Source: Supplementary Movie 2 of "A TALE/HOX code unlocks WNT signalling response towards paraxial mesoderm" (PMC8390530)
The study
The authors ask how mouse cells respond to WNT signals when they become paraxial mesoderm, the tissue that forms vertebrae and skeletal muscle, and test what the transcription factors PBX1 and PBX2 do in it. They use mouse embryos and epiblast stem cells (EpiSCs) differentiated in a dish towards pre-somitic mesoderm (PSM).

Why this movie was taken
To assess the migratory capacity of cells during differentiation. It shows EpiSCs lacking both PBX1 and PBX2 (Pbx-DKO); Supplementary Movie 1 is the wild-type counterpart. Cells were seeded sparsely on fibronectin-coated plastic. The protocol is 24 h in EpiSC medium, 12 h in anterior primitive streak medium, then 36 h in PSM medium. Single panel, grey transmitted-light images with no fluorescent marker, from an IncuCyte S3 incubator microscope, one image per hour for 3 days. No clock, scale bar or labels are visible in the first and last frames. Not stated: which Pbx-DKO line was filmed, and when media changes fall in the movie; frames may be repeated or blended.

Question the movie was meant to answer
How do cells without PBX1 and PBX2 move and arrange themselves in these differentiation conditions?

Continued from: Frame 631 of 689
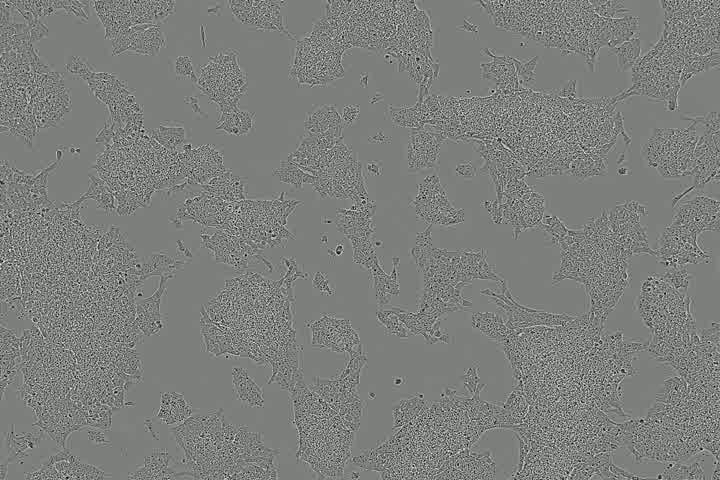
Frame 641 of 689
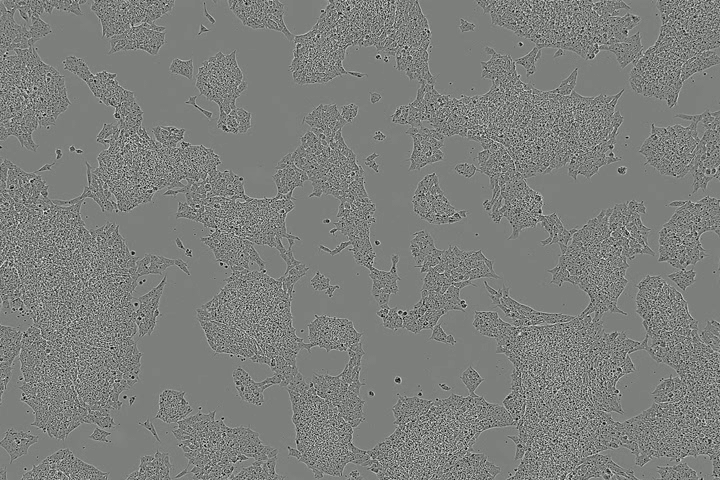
The PBX-deficient tissue lets go of the long strand it had just stretched across a gap, so contact by stretching is quickly reversible here. The central colony's corner is blunter and separate, while the strand stays rooted on the lower-right colony's shoulder with its free end still elongated. This suggests that the junction at its tip failed before its matrix grip. Links from the upper-right sheet to the colony beyond it, and from the lower-right colony's upper lobe to the far-right tissue, also part.

Elsewhere tissue gathers within the same hour. The spiky island above the upper-right sheet joins it broadly, and the elongated cells on that sheet's flank are replaced by a continuous, jagged margin, so most probably were reabsorbed rather than escaping. The slanting slab meets the rounded colony above its corner and renews contact below. A small oval island extends a taper to the lower-centre colony, the bridge's clump touches that colony from the other side, and the foot of the bridge joins the broad sheet to its right.

At about 64 h on the same timing assumption, protrusion is active, but still mostly rearranges cohesive groups rather than dispersing them.

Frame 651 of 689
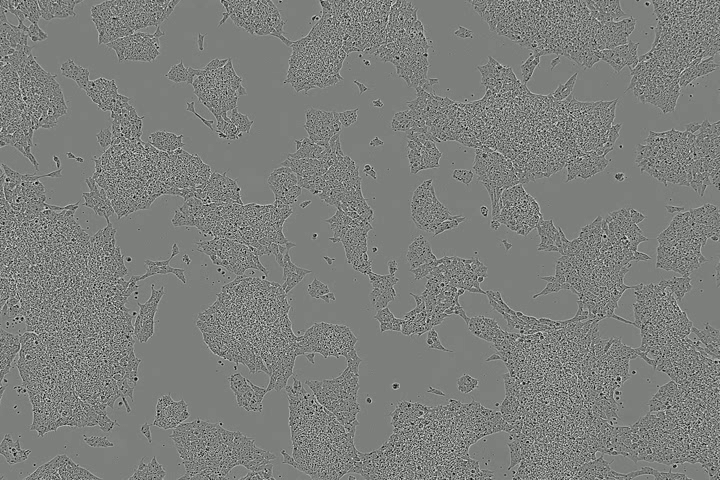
The PBX-deficient tissue remakes the contact it had just lost, so the failed strand was only a pause. Within about an hour, the central colony's tapered edge meets the strand on the lower-right colony's shoulder again, and a second thin link forms nearby, leaving a small gap between them. The strand's cells probably kept their fibronectin grip, making re-engagement quick.

The big left colony swaps one link for another: its old arc to the colony above parts into a tapered stub, while facing points meet just beside it. The U-shaped bridge does the same, as its clump fuses broadly with the lower-centre colony while the original link lower down narrows and begins to part. Upper-left, a small island docks onto its larger neighbour. At far right, the oval colony joins the tissue below, and the lower-right tissue reaches out again with thin processes.

On the left colony's flank, the side arm thins to a stalk carrying a spiky, branched group, and the sheet beneath pulls away. This is the best candidate for local escape, yet these cells stay joined to one another. At about 65 h on the same timing assumption, they look like exceptions.

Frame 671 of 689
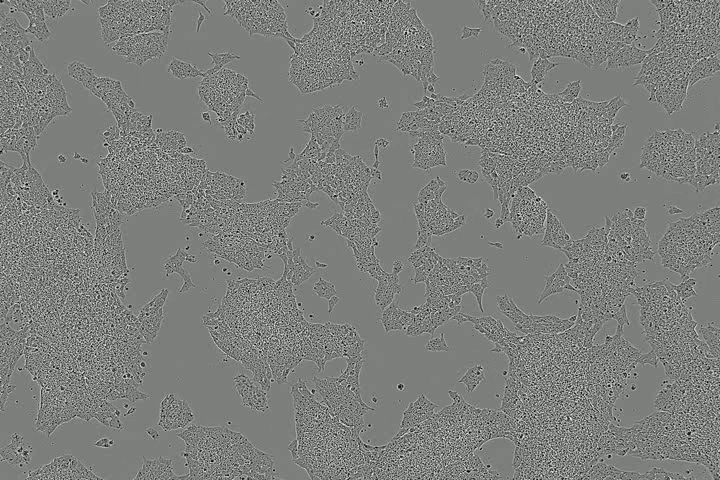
The PBX-deficient tissue now sheds a small group from its edge, but the group leaves joined together rather than as separate cells. In the first hour, the stalk holding the spiky group to the big left colony fails; by the second, the group sits farther off and is compact and branched. Protrusive traction probably broke the thin junctions. The sheet beneath moves the other way, touching the colony and then joining it along its flank, so my reading that it was pulling away was only temporary.

Consolidation still dominates. The thin link from the left colony to the one above becomes a broad neck around a small hole, which is then lost, and tissue at the far left also joins this colony. The crescent-shaped island reaches the central colony through a narrow neck. The original link of the U-shaped bridge is now fully parted, with ragged ends on both sides, but the former clump still ties the two arms together above it. The stretched strand at the lower-right colony's shoulder lets go again and blunts, while the second link nearby holds.

Small round bodies gather in the gaps and along dense margins, probably shed or dying cells, though no death marker is present; the wild-type culture accumulates them too. At about 67 h on the same timing assumption, escape is real but rare and collective.

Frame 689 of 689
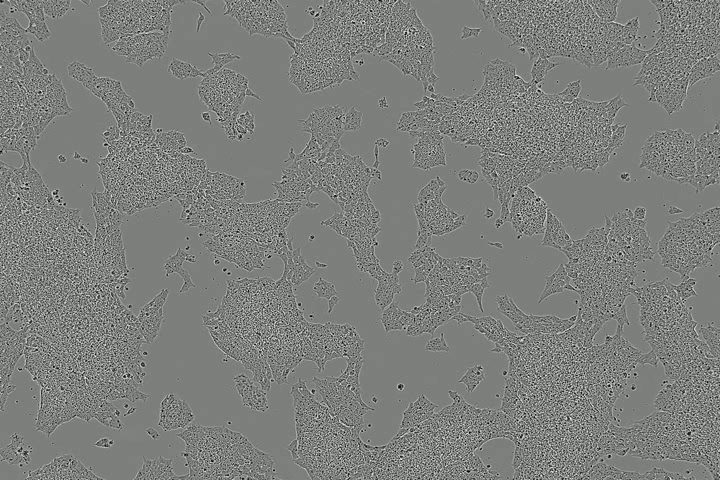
The PBX-deficient tissue shows no change in this interval: every colony edge, narrow link and lone spindle cell, including the group shed from the big left colony, keeps its place and shape. Earlier, contacts formed or failed within an hour, so this is the last image, at about 67 h, held to the end, not cells that stopped moving. It cannot tell us whether the shed group disperses or is reabsorbed.

The endpoint is therefore the arrangement already reached: large, joined sheets with pointed, fibronectin-gripping corners covering about two-thirds of the field, a few small islands, rare single cells and scattered round bodies that may be dead. Across this movie, cells without PBX1 and PBX2 crawl, protrude and rearrange, but mostly as cohesive groups, probably held by persistent cadherin junctions under actomyosin tension. The wild-type movie, filmed the same way, differs: there the cells spread into loose, individually outlined layers with ragged edges, cover nearly the whole field by about 50 h and only later condense. The wild-type field began denser, but its borders are also more ragged when the two cultures cover the same area. This fits incomplete EMT without PBX, though with one field per genotype and no markers, neither fate nor junctions are shown.

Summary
Mouse epiblast stem cells lacking PBX1 and PBX2 were pushed toward pre-somitic mesoderm, a transition in which cells normally loosen their epithelial contacts and migrate over matrix. Times count one hour per image from the first. The culture began as sparse single spindle cells and by 28 h covered about a third of the field: most separate pieces were single cells or small clumps, but much of the area already lay in cords and islands. Groups contracted until about 30 h, then respread and merged. By about 48 h most tissue lay in cohesive islands and sheets, with few lone cells. Division probably supplied much of the later growth in area. From about 34 h, narrow links snapped, recoiled and often rejoined, sometimes within an hour, as expected if contractile tension competes with cell–cell adhesion. From about 52 to 61 h, colonies filled their notches and bridged gaps, and near 60 h roughly half to two-thirds of the tissue became one connected mass. The big left colony's flank frayed from about 59 h, and at about 66 h one small group left it, still joined together. The movie ends at about 67 h with large connected sheets covering two-thirds of the field, their pointed corners still gripping fibronectin. Broad dispersal never appeared.

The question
Pbx-DKO cells move, but mainly as cohesive groups. They crawl, protrude, merge and split, yet gather into smooth-edged sheets rather than spreading as individual mesenchymal cells. The movie answers the descriptive question clearly at colony scale: compare the scattered pieces at frame 281 with the islands at 481 and the joined sheets at 551, 611 and 689. The wild-type movie makes the contrast: from about 32 h its cells flatten into loose, individually outlined layers, and they cover about 60% of the field by 36 h (36% here) and about 90% by 50 h. The wild-type field started denser (about 16% against 9%), so density contributes, but at equal coverage wild-type tissue has nearly twice as much edge per area and spreads faster: it goes from about 44 to 61% cover in 6–8 h, against about 14 h here. One field per genotype, hourly images and lack of tracking leave single-cell speed and paths unmeasured, and movement inside sheets is hidden. Fate, cadherins and EMT are unlabelled, and media changes are unmarked. Incomplete EMT after PBX loss is therefore plausible but not shown. A precedent is the mouse lacking FGFR1, where streak cells that fail to lower E-cadherin also fail EMT and migration (PMC3071786).

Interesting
First, clumps tighten at about 25–30 h in both genotypes, and the cultures diverge only afterwards, when wild-type cells loosen and spread. A response to streak medium is likely if filming began with the protocol; PBX would then matter for leaving the compact state rather than entering it. Confidence is moderate. Marked media changes, matched seeding density and E-cadherin imaging would test this.

Second, links between colonies fail at narrow necks and often re-form, as with the central strand (631–651) and the U-shaped bridge (481–521 and 601–611), whose original link finally parted near 651–661 after a neighbouring contact had taken over. Junctions may yield under actomyosin tension yet remain competent to rejoin. I am confident of the reversibility, moderately of the mechanism. Laser cutting, mild myosin inhibition and E-cadherin imaging would test it.

Third, the group shed around frames 651–671 leaves as a spiky cluster after about six hours of fraying, and it remains separate in the last image. It could be a partial-EMT subpopulation, or simply a torn edge. Confidence is low, from one event. Live reporters for T, Tbx6 and E-cadherin, with longer filming, would show whether shed groups differ in fate.

